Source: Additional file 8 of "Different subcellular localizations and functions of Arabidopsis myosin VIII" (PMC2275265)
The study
The authors express fluorescent fusions of truncated myosin VIII proteins, such as ATM1 (IQ-tail, lacking the motor head), in Arabidopsis roots and Nicotiana benthamiana leaves. They compare where these fusions sit with markers of endosomes, ER and plasmodesmata, and film some of the labelled organelles.

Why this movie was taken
It shows an endosomal marker without the truncated myosin, for comparison with movies in which both are expressed. An abaxial (lower side) leaf epidermal cell of N. benthamiana transiently expresses ARA6-GFP after Agrobacterium infiltration. ARA6 is an Arabidopsis Rab5-type small GTPase used as an endosome marker; green is ARA6-GFP. Single panel, one channel, laser-scanning confocal microscope. Images were taken every 1.3 s, 20 frames, so about 25 s in all; playback is at 8 frames per second. No clock or scale bar is visible in the first and last frames, and no scale is stated for this movie.

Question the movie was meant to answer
How do ARA6-GFP labelled organelles behave over time in a leaf epidermal cell when no truncated ATM1 is expressed?

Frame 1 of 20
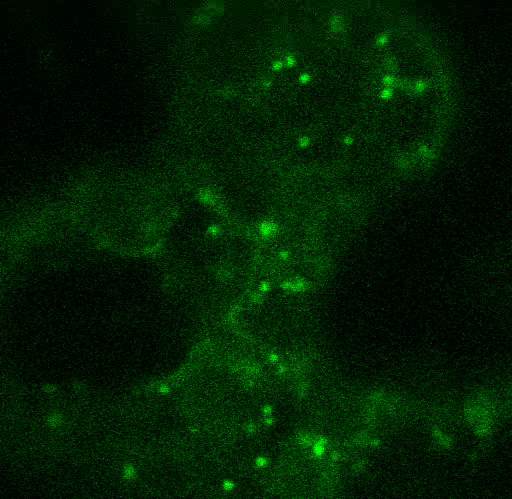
The lower epidermal cell is a lobed pavement cell in which a large vacuole presses the cytoplasm into a thin layer beneath the plasma membrane, and endosomes travel within that layer. ARA6 is a plant-specific Rab5-type GTPase that anchors to membranes through N-terminal lipids rather than the usual C-terminal prenyl groups. Work elsewhere places it on late, multivesicular endosomes and partly on the plasma membrane. In leaf epidermis such organelles typically ride actin filaments, driven largely by class XI myosins and the streaming they generate. Truncated ATM1 is absent here, so the movie probes the marker's baseline mobility, with the caveat that overexpressed ARA6 could itself alter endosomes.

At the start, the cell carries a few dozen separate ARA6-GFP bodies, scattered through the lobes and the narrow neck between them, some paired or clustered. Their discreteness suggests that ARA6 is concentrated on individual endosomes. A weaker haze follows the cell's lobes and fine curved tracks, probably ARA6 in the cytosol or at the plasma membrane, with cytoplasm thinned around the vacuole. One elongated body in the neck could be touching endosomes or one moving during the scan; a single frame cannot tell which, nor reveal which bodies are mobile.

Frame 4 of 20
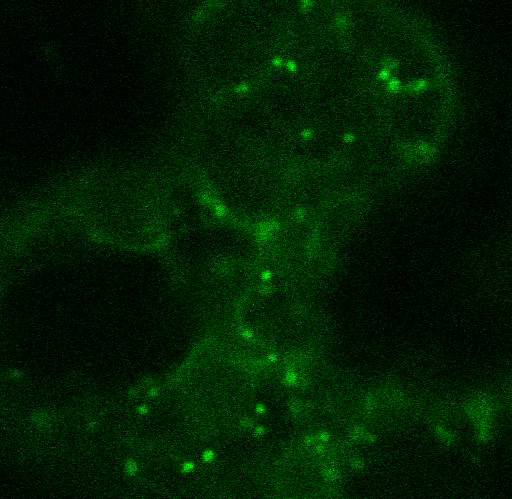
ARA6-GFP endosomes in this cell are mobile, but each moves and pauses on its own schedule. Over about 4 s, two bodies in the lower part of the cell travel the same way, one behind the other. The leader barely moves at first and then advances several body-widths, while the follower hops, stalls for about a frame and hops again. One of two bodies beside the curved track in the neck leaves its partner in the last 1.3 s and appears partway along the arc, so that track is probably a cytoplasmic strand carrying traffic. Two bodies in the upper lobe hardly shift.

This mix of runs and rests fits intermittent myosin XI transport along actin better than uniform drift, though local streaming could contribute, and neither actin nor motors are labelled.

The bright lower cluster does not simply spread out: it loses about a third of its ARA6 signal in one 1.3 s step, leaving three small bodies. A bright body appears at the base of the neck in the same step, carrying about as much signal as was lost. It probably left the cluster, but the leap is about eight body-widths, so the link is unproven. The elongated neck body gives way to a single spot and then disappears, perhaps by leaving the focal plane, so its nature remains unsettled.

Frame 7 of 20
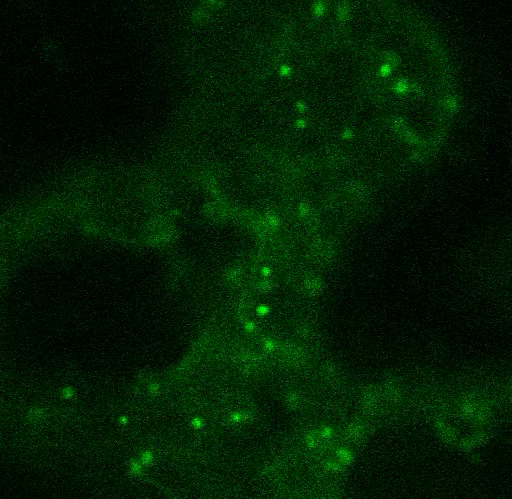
The endosomes keep switching between transport and rest, and a moving one can pass a resting one without staying joined to it. A bright ARA6-GFP body from the base of the neck meets a dimmer, nearly stationary one, apparently stays close to it for another frame, then separates and passes a second slow body farther up the neck. In the frame between, the two look about equally bright, and the one that leaves then appears nearly twice as bright, so brightness cannot identify it. Its continuous route makes the same organelle likely, which points to brief contact or overlap rather than lasting fusion, with movement through the focal plane changing its signal. Because its neighbours barely move, bulk flow alone fits poorly; selective pulling by myosin along actin is more likely.

The lower leader makes two long steps and then slows, while its follower comes to rest beside a stationary body. Behind them, one of two touching endosomes leaves in the same general direction, perhaps along a shared route. In the upper lobe, a previously paired body breaks away toward the neck. Neighbouring endosomes thus differ in when they engage transport, perhaps through motor attachment or local tethering.

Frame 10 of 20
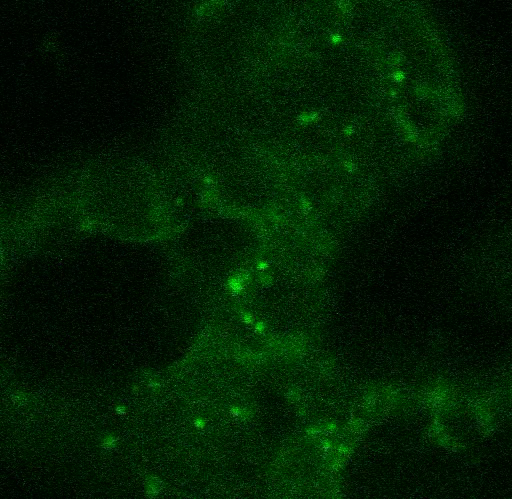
The endosomes' traffic is still organelle by organelle, and this interval adds movement in opposite directions. In the lower part of the cell, two adjoining ARA6-GFP bodies part: one moves down and the other up and away, mostly in the last 1.3 s, while bodies nearby hold almost still. A single local stream cannot easily do this. Separate motor-driven runs on differently oriented actin filaments probably can, though whether the pair was ever joined is unknown.

In the upper lobe, one member of a pair heads toward the neck, passes close to a resting endosome and shortens its steps. Another body then comes in and stops against the remaining member. They still look like two touching bodies, so this may be docking or simple overlap, not demonstrated fusion.

The bright neck traveller probably continues along the curved edge, dimming and then slowing beside a faint body, where the signal becomes larger and brighter. Refocusing or overlap could explain that as well as fusion.

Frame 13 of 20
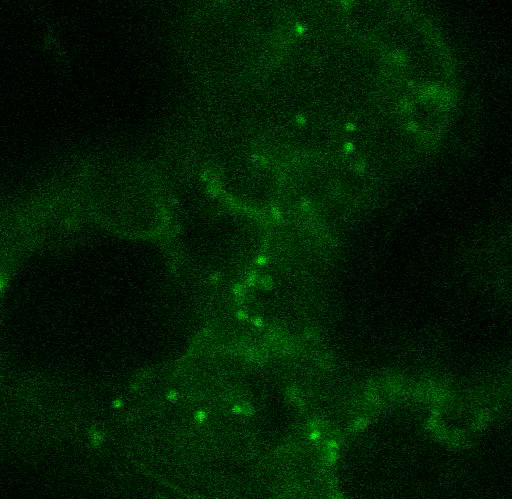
The endosomes make short contacts and then part, with organelles left resting at the meeting places. In the neck, a bright ARA6-GFP body, probably the earlier traveller, leaves the faint body it overlapped and reaches the resting pair farther down within 1.3 s. It stays against the pair for about two frames and is then gone from view, leaving both pair members near their original places. The earlier enlargement was therefore probably overlap, not fusion. Its reversed course suggests a switch between actin filaments, or filaments of opposite polarity, since class XI myosins generally walk one way.

The upper-lobe pair also separates: one member runs to a resting endosome and skirts it with shortening steps, still moving by more than a body-width in the last 1.3 s, while its partner stays put. So that contact was reversible. Another bright body there leaps about six body-widths and then heads partly back, probably a second change of course by one organelle.

The lower cluster holds nearly still, then rearranges within 1.3 s, while bodies nearby barely move. Such abrupt local release again favours individual motor engagement over broad streaming, though small local flows remain possible.

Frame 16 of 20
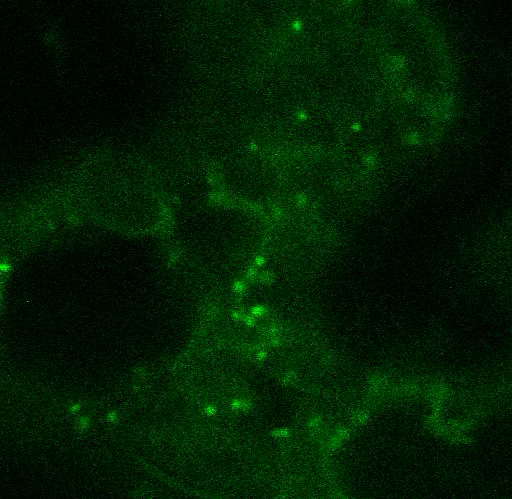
The endosomes continue their stop-and-go traffic. In the lower cell, an ARA6-GFP body leaves the cluster, makes two clear steps, then nearly stops over the last 1.3 s, while the close pair beside its path hardly shifts. Farther out, a fast endosome closes on a slower one until they almost touch. In the last 1.3 s both lie farther from the neck and apart again, one of them having covered at least six body-widths, while a dim third body nearby shifts the same way. I cannot tell whether the two passed each other, but lasting fusion is unlikely, and movement of all three in one direction allows a shared track or local stream.

In the neck, several endosomes stay strung along the curved strand, so that route is not carrying everything along at once. The resting pair shifts slightly, then a bright third body appears against it in the last 1.3 s. It probably arrived quickly or rose into focus, since no path is visible.

In the upper lobe, a bright body overlaps a dim neighbour, and soon only one dim signal remains. Exit from the focal plane explains this better than fusion, which should have conserved brightness. Selective motor engagement and local tethering remain the likeliest basis, though neither is labelled.

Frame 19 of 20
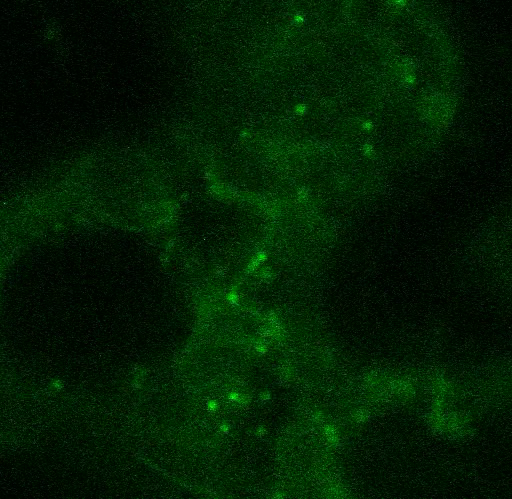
The endosomes now show both kinds of movement at once: single departures and a group travelling together. In the outer part of the lower cell, three ARA6-GFP bodies move the same way, away from the neck, with their longest steps in the first 1.3 s. They then slow, and finally only one remains in view, almost stationary. Such a convoy could share an actin bundle or ride local streaming, so flow deserves more weight here. It is not cell-wide, because endosomes nearer the neck base barely move.

There, an elongated body shifts sideways and resolves into two; one then runs off while the other holds, suggesting two adjoining endosomes rather than fission.

In the neck, the long-resting pair and its visitor are gone from their site within 1.3 s, while bodies crowd together higher on the strand. In the same step the strand's rounded bend becomes a sharp fork, with diffuse signal fanning out beside it. The cytoplasmic strand itself was therefore remodelled, and it may have carried endosomes with it, so motor pulling on each body is not the only explanation. One frame later a single bright body remains at the fork; identities are uncertain. Rest there was probably a reversible pause, not permanent anchoring.

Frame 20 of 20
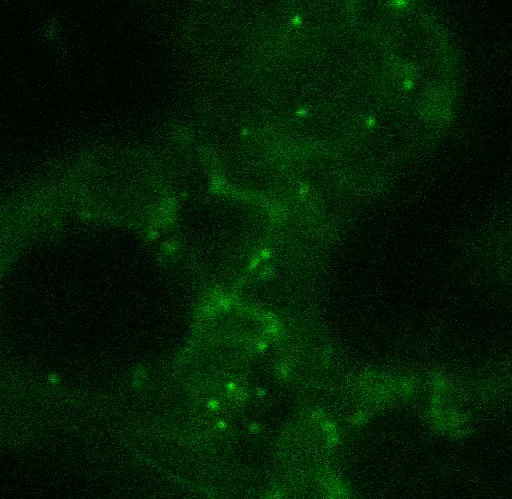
The endosomes end the film as they began, each moving or resting on its own schedule. In the neck, the bright ARA6-GFP body at the bend of the strand is gone within 1.3 s, while the two just above it advance only slightly. The branching strand remains without it, with diffuse signal around the bend, which supports a cytoplasmic route that outlasts its cargo. Two bodies come into view at the edge of the side lobe; fast arrival or rising into focus are both possible, and I cannot link them to the lost one.

In the lower cell, one endosome edges away from a dim neighbour while the bright body beside it stays put. In the upper lobe, only one of two close bodies remains, without clear brightening, so fusion is not shown.

Over about 25 s without truncated ATM1, many ARA6 endosomes in this cell are mobile, with runs, pauses and brief contacts. Actomyosin transport, perhaps with local streaming, is the likely but untested cause.

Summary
ARA6-GFP marks separate endosomes in the thin cytoplasm around the vacuole of a pavement cell, and each switches between transport and rest. At 0 s (frame 1) they lie scattered through the lobes and neck. By about 4 s, some run several body-widths while neighbours barely move. By 8–12 s (frames 7–10), moving endosomes pass resting ones, and two adjoining bodies part in opposite directions. At about 16 s (frame 13), endosomes line the curved strand in the neck, and at about 20 s (frame 16) several remain there. At about 22 s the strand's bend turns into a fork and endosomes leave that site, while three bodies in the lower cell travel the same way between about 20 and 22 s. At about 25 s (frame 20), the forked strand persists with fewer endosomes along it. In the same cell type, organelles carrying a green-algal ARA6 that co-localises with Arabidopsis ARA6 alternate directed runs with oscillation, and cytochalasin D stops the runs (PMC3871812). Actin-based transport by class XI myosins, or the streaming they generate, therefore probably explains this behaviour, but neither component is labelled here. Individual timing suggests selective motor engagement; the group movement and the reshaped strand leave room for local streaming.

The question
Without truncated ATM1, many ARA6 endosomes in this cell are mobile, with fast runs, pauses, opposing movements and brief contacts. Others hardly move for many frames. After removing whole-cell drift, about half of the detected bodies still have a body at their place 1.3 s later; the rest have moved, overlapped or left focus. Frames 4–10 show runs beside resting neighbours, frames 7–10 opposed movement, frames 10–13 reversible contacts, and frames 16–19 group movement. The movie answers the question clearly for this one cell over 25 s, but only partly as a general baseline. Endosomes enter and leave focus, fast ones can lose their identity over 1.3 s, and no scale allows speeds. In the companion film with truncated ATM1 (file 9), about four-fifths of detected ARA6 bodies keep their place per step. That is consistent with less movement, but it is one other cell with denser signal, so a claim about truncated ATM1 needs matched movies of many cells.

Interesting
1. Endosomes meet and part without evident fusion (frames 7–13). This could be transient tethering or mere overlap in projection. I am confident that several separate, but unsure that their membranes touch. Fast volumetric imaging with two-colour or photoconverted ARA6 would test for contact and mixing.

2. A few upper-lobe endosomes seem to creep in one direction, but most of that is drift: cell outline and neighbouring cells shift together by about three body-widths over the movie. Once this is removed, one endosome holds within about half a body-width over frames 1–13 and another within about one over frames 11–20. The first then moves off sideways, so its rest was reversible. Confidence in the drift is high, in true tethering moderate. Imaging actin and ER alongside would test anchoring.

3. Endosomes gather on the neck strand, then some disappear quickly as the strand is reshaped (frames 13–20). It could be an actin-rich route where cargo pauses at bends or branches, or a moving strand that carries its cargo. I am fairly sure of the clustering and reshaping, not of their cause. Co-imaging Lifeact, with latrunculin B or dominant-negative myosin XI tails, would help; tracking inert particles would reveal streaming.

